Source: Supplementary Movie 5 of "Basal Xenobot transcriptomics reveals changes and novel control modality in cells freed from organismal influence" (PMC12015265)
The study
The authors cut ectodermal explants (animal caps) from stage 9 Xenopus laevis embryos, let them round up and mature for 7 days at 14 °C into basal Xenobots (wild-type, no sculpting or added materials), and compare their gene expression and behaviour with age-matched embryos.

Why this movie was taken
It is the raw time-lapse of one representative mature, autonomously motile day 7 Xenobot, which moves by cilia. It was placed in the centre of a 60 mm petri dish (1% agarose base, 14 ml of 0.75X MMR) standing on a speaker. No fluorescent marker; camera on a dissection microscope, single view. One frame was taken every 2 s and played at 30 frames per second, so 1 s of movie is 1 min. The 30 min cover 10 min without vibration, 10 min with a 300 Hz sine-wave vibration, and 10 min after it was turned off. About half of the 900 frames in this file appear to be repeats. No clock, stimulus label or scale bar is visible in the first and last frames.

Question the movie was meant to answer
Does the motion of a day 7 Xenobot differ between the periods with and without acoustic vibration, and if so how?

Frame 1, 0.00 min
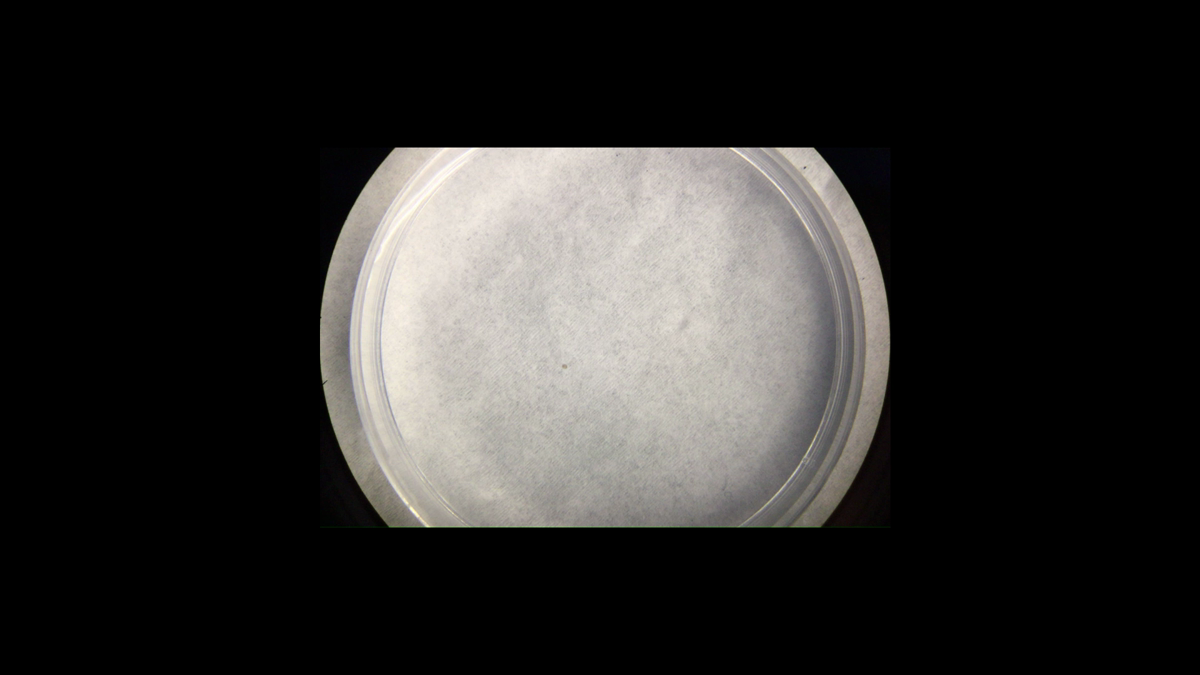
The small dark speck near the middle of the dish is very probably the Xenobot, a ball of frog ectoderm with no known nerve or muscle to drive it. At about a hundredth of the dish's 60 mm width, it is roughly half a millimetre across, as expected for an animal-cap explant. Its opacity fits cells packed with yolk and pigment; in such explants, maternal yolk supplies the fuel. In other work, animal caps left to themselves become mucociliary epidermis, with multiciliated cells among mucus-secreting cells and ionocytes. Dynein-driven cilia push water along the surface, and how those cells are spread and oriented sets whether the body travels straight, circles or spins. None of these cells or cilia is resolved here, so the path of the whole body has to report their combined thrust.

The experiment asks whether a 300 Hz vibration changes that path, and whether any change outlasts it. A response could come from mechanosensitive channels and calcium altering ciliary beat, but vibration might also push the body passively through streaming in the medium.

By the protocol, this is the start of the unstimulated period. The Xenobot sits alone, well away from the wall, so its early movement should be free of wall contact. One frame cannot show whether it is already swimming.

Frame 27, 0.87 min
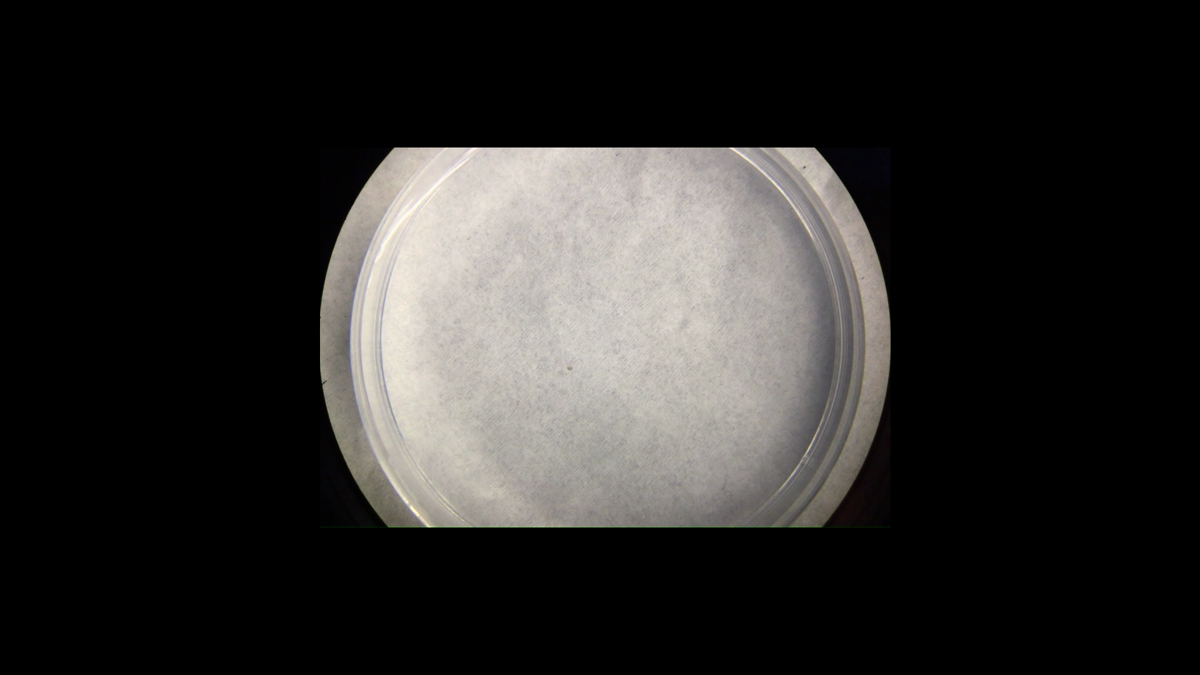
The Xenobot is already swimming before any vibration, and it is turning tightly as it goes. In about 52 s it travels roughly 1.1 mm, near 20 µm/s, but ends only 0.6 mm, about one body length, from its start, while the dish stays still. Its heading swings clockwise by about 200°, nearly 4° per second, so the path is a U-turn only slightly wider than the body.

A curved path is what uneven ciliary thrust would give: if multiciliated cells on one side push harder, or their beat directions are not aligned around the body, the net force comes with a torque. That is inference, since no cilia are resolved. Slow drift in the medium could also carry the body, but a turn this tight fits self-propulsion better. If the turn continues, the Xenobot will close a small loop in about two minutes, giving a baseline for judging the vibration.

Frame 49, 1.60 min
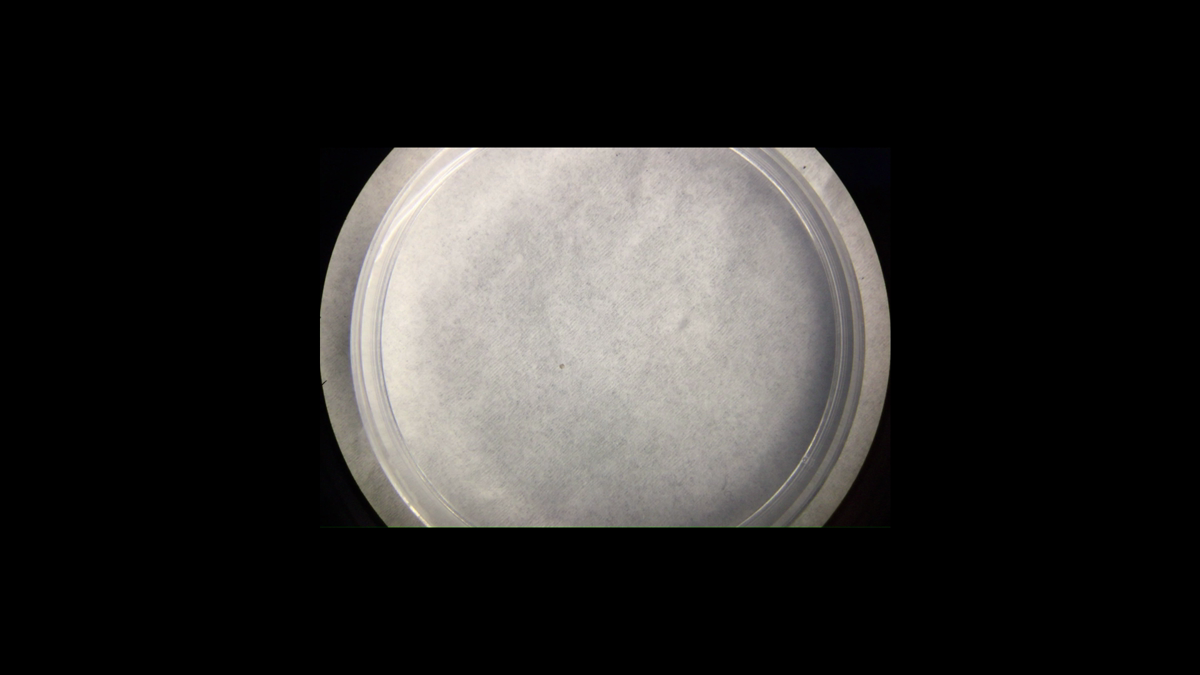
The Xenobot keeps swimming without vibration, on a slightly wider curve and a little faster, so its multiciliated cells are still giving steady thrust together with a turning torque. It travels about 1.1 mm in 44 s, near 25 µm/s against 20 in the first minute, and never pauses. Its heading swings clockwise by nearly 120°, about 2.6° per second, which corresponds to a circle roughly 1.1 mm or two body lengths across.

A persistent turn of one sense fits a lasting asymmetry in the placement or beat direction of cilia. The rise in speed as the curve loosens could mean that the body has rolled and presents its cilia differently to the dish floor, that their beat has changed, or that this part of the turn happens to run with a slow drift of the medium. None of these can be told apart yet. The baseline therefore already includes changes in speed and curvature, and the vibration effect would have to exceed them.

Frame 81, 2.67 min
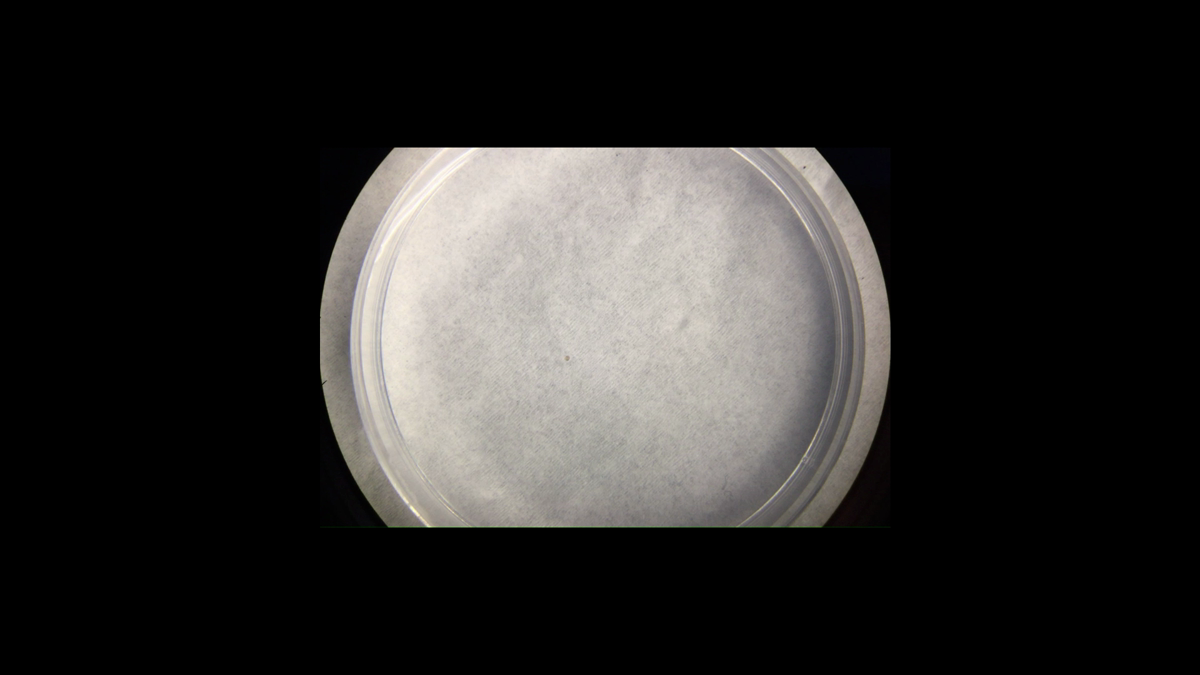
The Xenobot completes its first full clockwise rotation of heading, near 2.4 min, so its cilia give steady thrust with a steady torque before any vibration. It travels about 1.4 mm in 64 s, near 22 µm/s, and turns by nearly 140°. It slows from about 27 to 17 µm/s through the interval while its turn tightens from about 2 to 3° per second.

At this size and speed viscosity dominates (Reynolds number about 0.01), so the body cannot coast. Its continuous progress means that the propelling force is being renewed throughout, presumably by dynein-driven beating.

A loop of about 2.2 min and roughly 1 mm across, of the same handedness throughout, favours an asymmetry built into the ciliated surface over random reorientation. Slowing at one side of the loop and speeding up at the other is what circling at constant speed would show if a slow drift carried the whole body; a tilted helical path could look similar, and no tracer particles show the flow.

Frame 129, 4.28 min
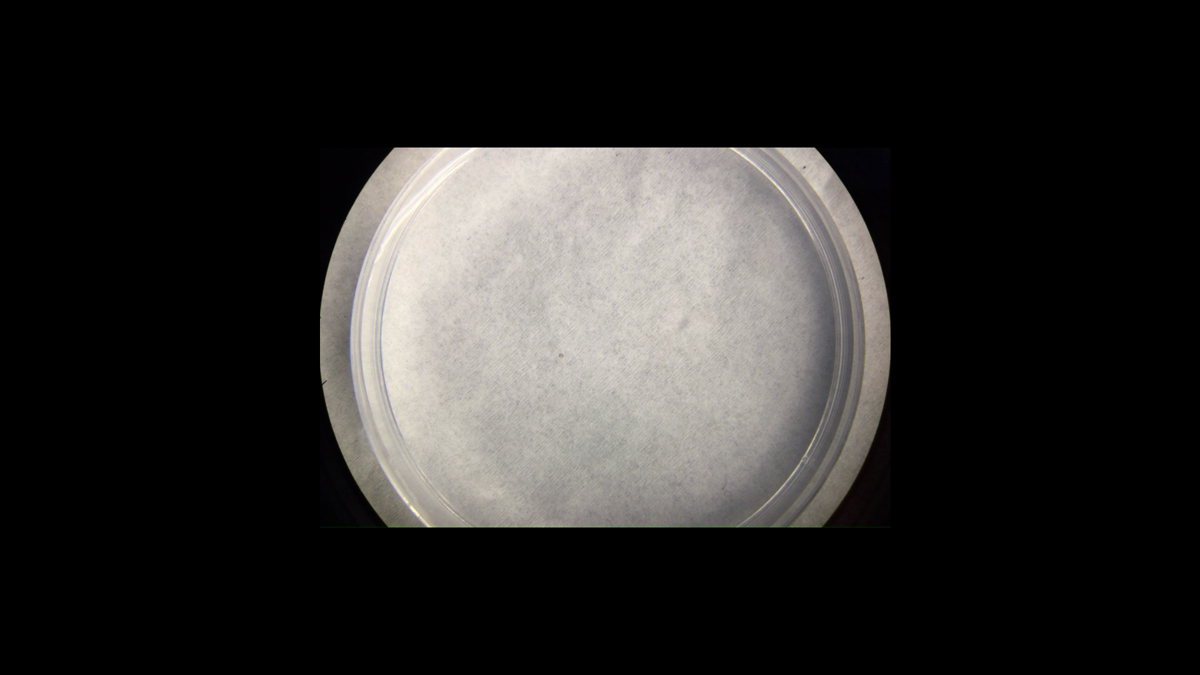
The Xenobot runs through three quarters of a clockwise loop before the vibration is due, so its cilia still drive it forward while turning it. Over 96 s it travels roughly 1.8 mm but ends only about 0.8 mm from where it began. Its heading changes by about 270°, some 2.8° per second, and the loop is about 0.9 by 0.55 mm, no more than two body lengths.

Its speed is not constant: it falls to about 14 µm/s in the tightest part of the loop near 2.9 min and recovers to about 23 near 3.8 min. The slow part is where the body heads against the direction in which the loops are advancing. That suggests circling with a steady ciliary imbalance on top of a weak translation, from flow or from a tilted helix, rather than a growing imbalance of thrust. Such a tight loop, well away from the wall, cannot be made by broad drift alone. The baseline thus includes regular changes in curvature, so tighter circling alone would be poor evidence of a response to sound.

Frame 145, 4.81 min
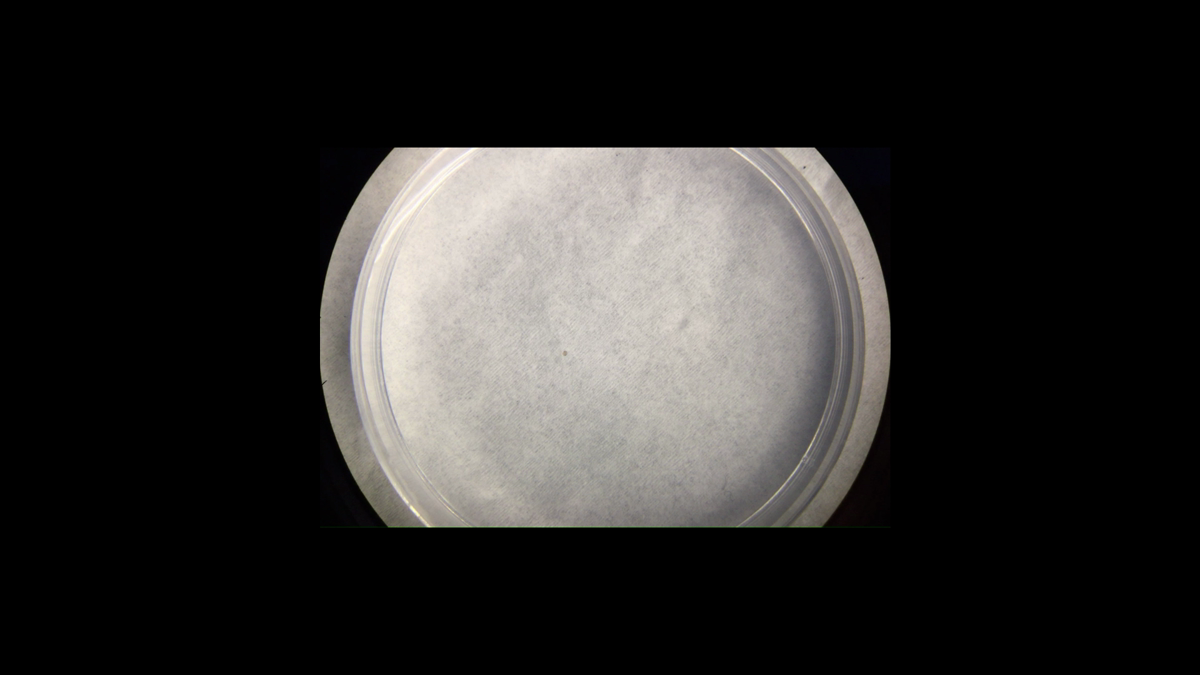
The Xenobot curls into the next tight loop, so its cilia keep turning it clockwise as its progress slows. It covers about 0.6 mm, roughly one body length, in 32 s without a pause, easing from about 21 to 16 µm/s. Its heading swings by about 95°, and the turn tightens from about 2 to 3.5° per second.

The turn keeps its handedness while its tightness rises and falls in step with speed, and this is the second slow, tight phase, about two minutes after the one near 2.9 min. Regular spacing like this needs no change in beat. At this low Reynolds number, a rigid body with a fixed ciliary pattern and steady beat could trace a flattened helix, or a flat circle carried by a slow drift, and either would look tight and slow once per turn. Irregular spacing would instead point to changing beat or contact with the agarose. No sound is due yet.

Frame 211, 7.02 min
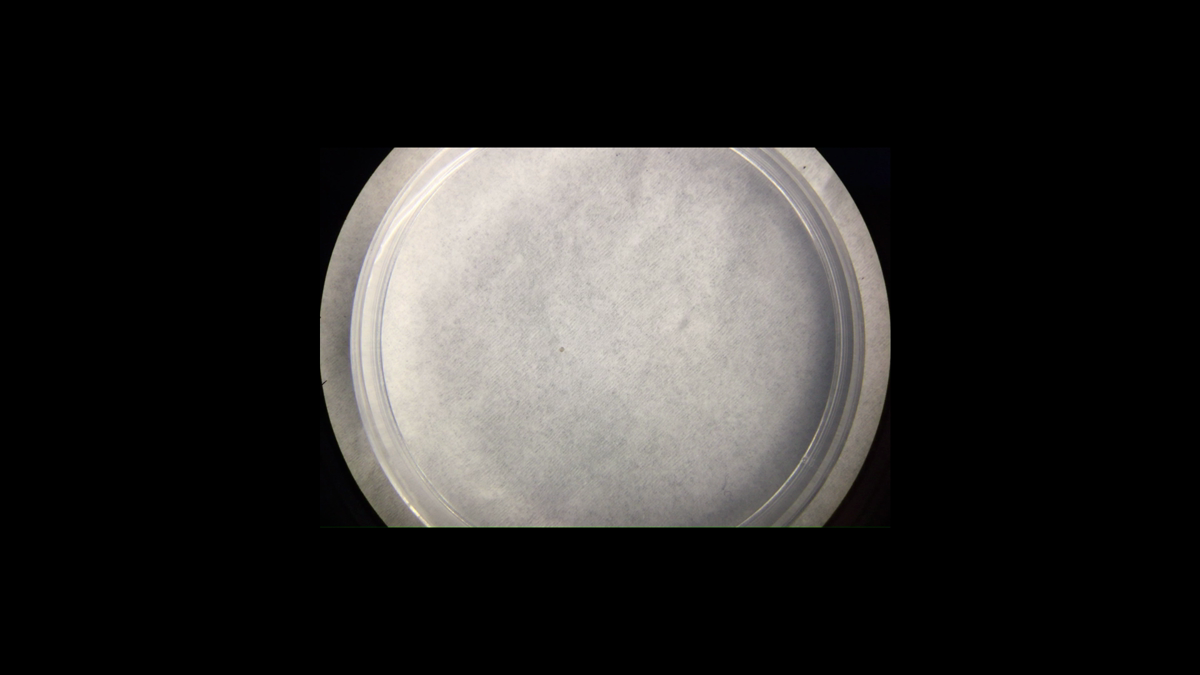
The Xenobot makes slightly more than one complete clockwise loop, so its multiciliated cells are delivering thrust and torque in a fairly constant ratio. In 132 s its heading turns by about 380°, near 2.9° per second. It travels roughly 2.8 mm at a mean of 21 µm/s but ends only about 0.6 mm from where it began. A full loop therefore takes about 2.1 min and measures about 1.1 by 0.6 mm.

The loop is neither even nor closed. The body is slow and tight near 4.9 and 7.0 min, at about 16 µm/s, and fast and looser near 5.8 min, at about 28, always fastest while heading the way the loops advance. Circling at about 21 µm/s plus a steady translation of about 5 µm/s reproduces this. The translation could be weak flow in the dish or the axis of a flattened helix; the circling fits a fixed ciliary asymmetry in a body probably held close to the agarose.

With sound not due until 10 min, a slowdown, stop or reversal under vibration would be more telling than another change in tightness.

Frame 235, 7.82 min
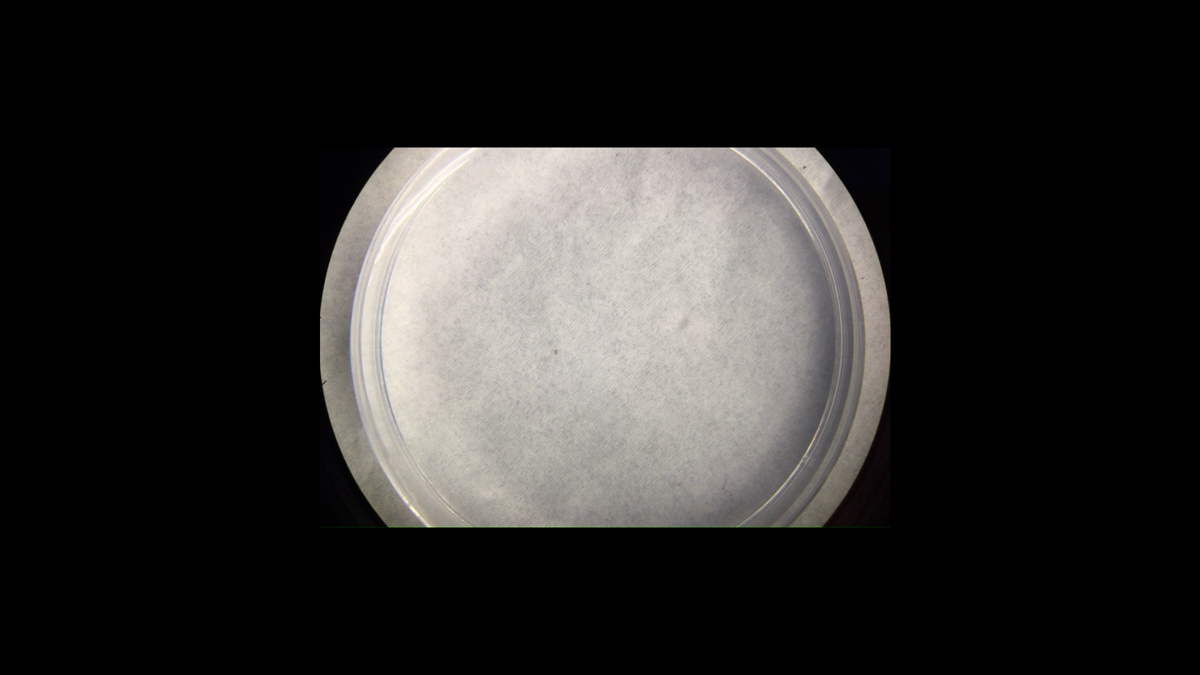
The Xenobot leaves the tight part of its loop and speeds up into the loose part, still without sound, so its cilia are probably producing the same lasting imbalance of thrust. In 48 s it turns clockwise by about 165°, travelling roughly 1 mm and ending about 0.75 mm from where it began. The turn eases from about 4.4 to 2.5° per second while speed rises from about 15 to 28 µm/s, with no pause.

This is the same sequence, at the same place in the loop, as in the previous turns about 2.1 min apart. A pattern locked to the direction in which the body points fits constant circling plus a weak fixed translation, or a flattened helix; random changes in ciliary beat would not keep time with heading.

Repeating the turn at a similar rate strengthens the case for a built-in asymmetry of the ciliated surface over chance steering. The sound is still about 2 min away.

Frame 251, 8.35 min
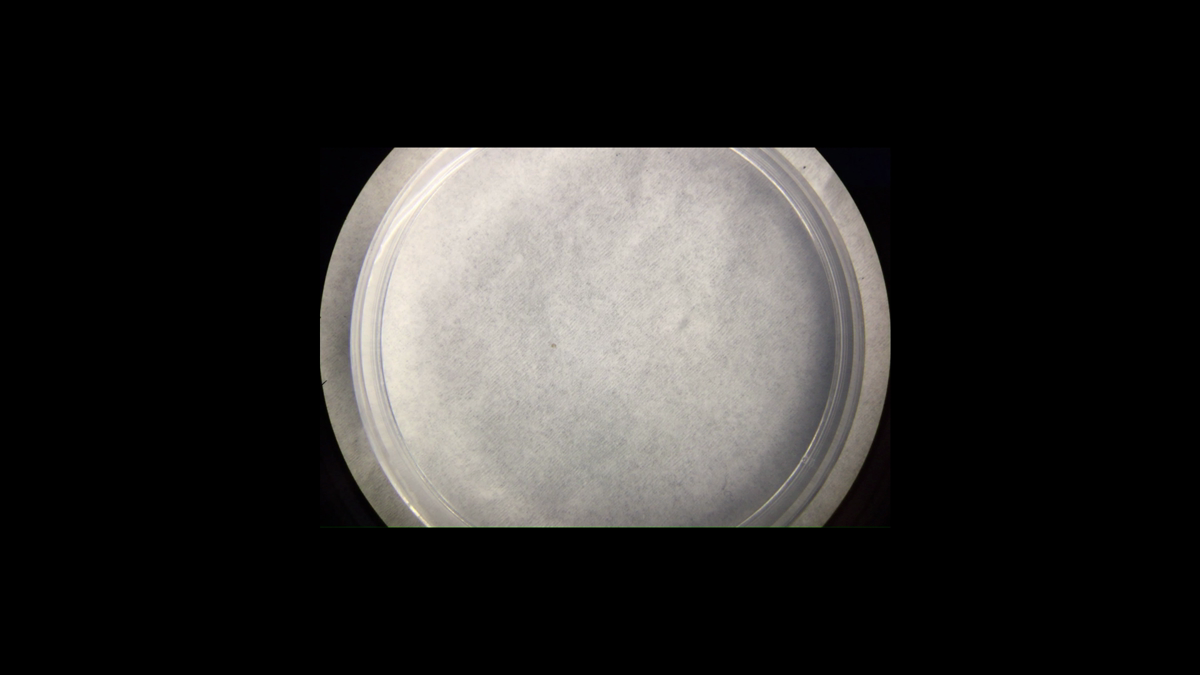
The Xenobot passes through the fast, loose side of its loop, as it has once in every turn. It travels about 0.9 mm in 32 s, near 27 µm/s, with no stop, while its heading swings clockwise by about 70°, or 2.2° per second.

Fast stretches have now come near 1.5, 3.8, 5.8 and 7.9 min, a little over 2 min apart, which is the time of one loop, and always when the body heads the way the loops advance. That regularity favours a fixed ciliary asymmetry, with a weak steady translation or a flattened helix, over random changes in beat. The baseline is therefore one repeated loop with a fast and a slow side, not an alternation of separate circles and runs. The next fast side falls near 10.1 min, just as the sound comes on, so some speeding up and straightening at that moment should not by itself be credited to vibration.

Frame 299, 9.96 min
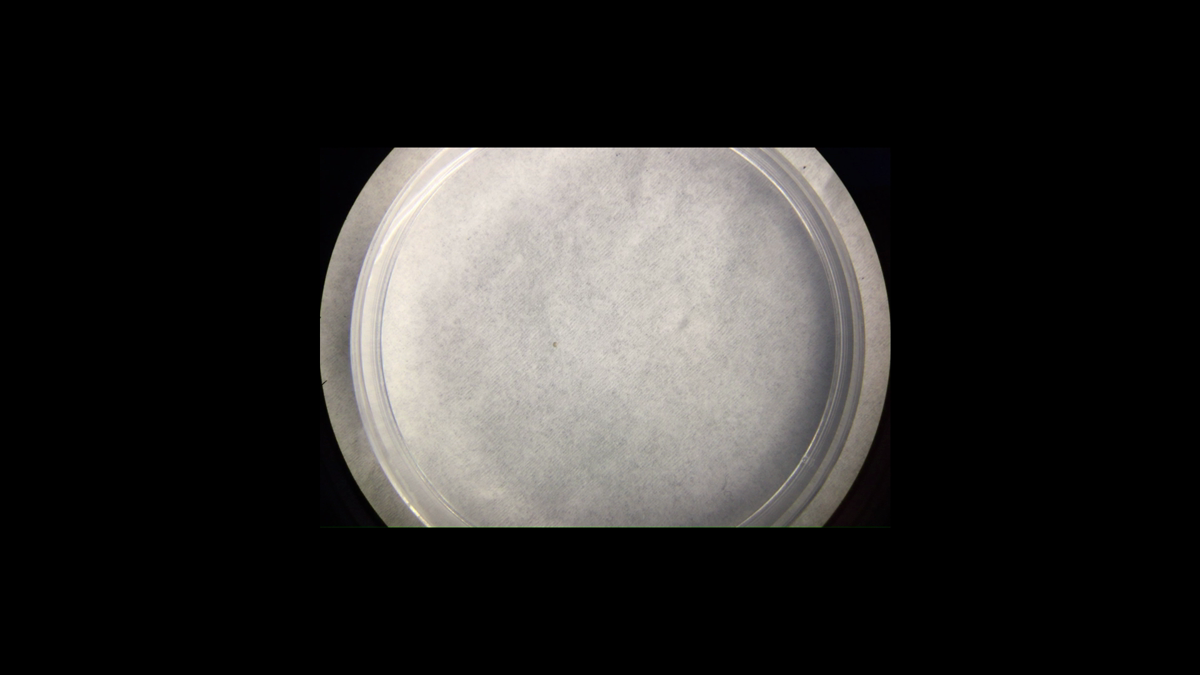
The Xenobot makes another clockwise loop, its last without sound, so its ciliated surface is still supplying thrust with the same turning torque. In 96 s its heading swings through about 290°, 3° per second. It travels about 1.75 mm yet ends only about 0.2 mm, less than half a body length, from where it began.

This loop, about 0.8 by 0.45 mm, is the tightest so far. Its speed falls from about 25 to 14 µm/s near 9.2 min and then recovers, with the turn tightest, about 4° per second, when the body is slowest. That is the slow side of the loop, due at this time, so neither a pause nor a change in beat is needed to explain it.

The unstimulated period ends here by protocol. Its baseline is unbroken clockwise looping: nearly five turns in 10 min, a mean speed near 21 µm/s with a range of about 14-28, and a net advance of only about 2.8 mm. Because circling yields little net displacement, path length and turning must be judged separately under vibration.

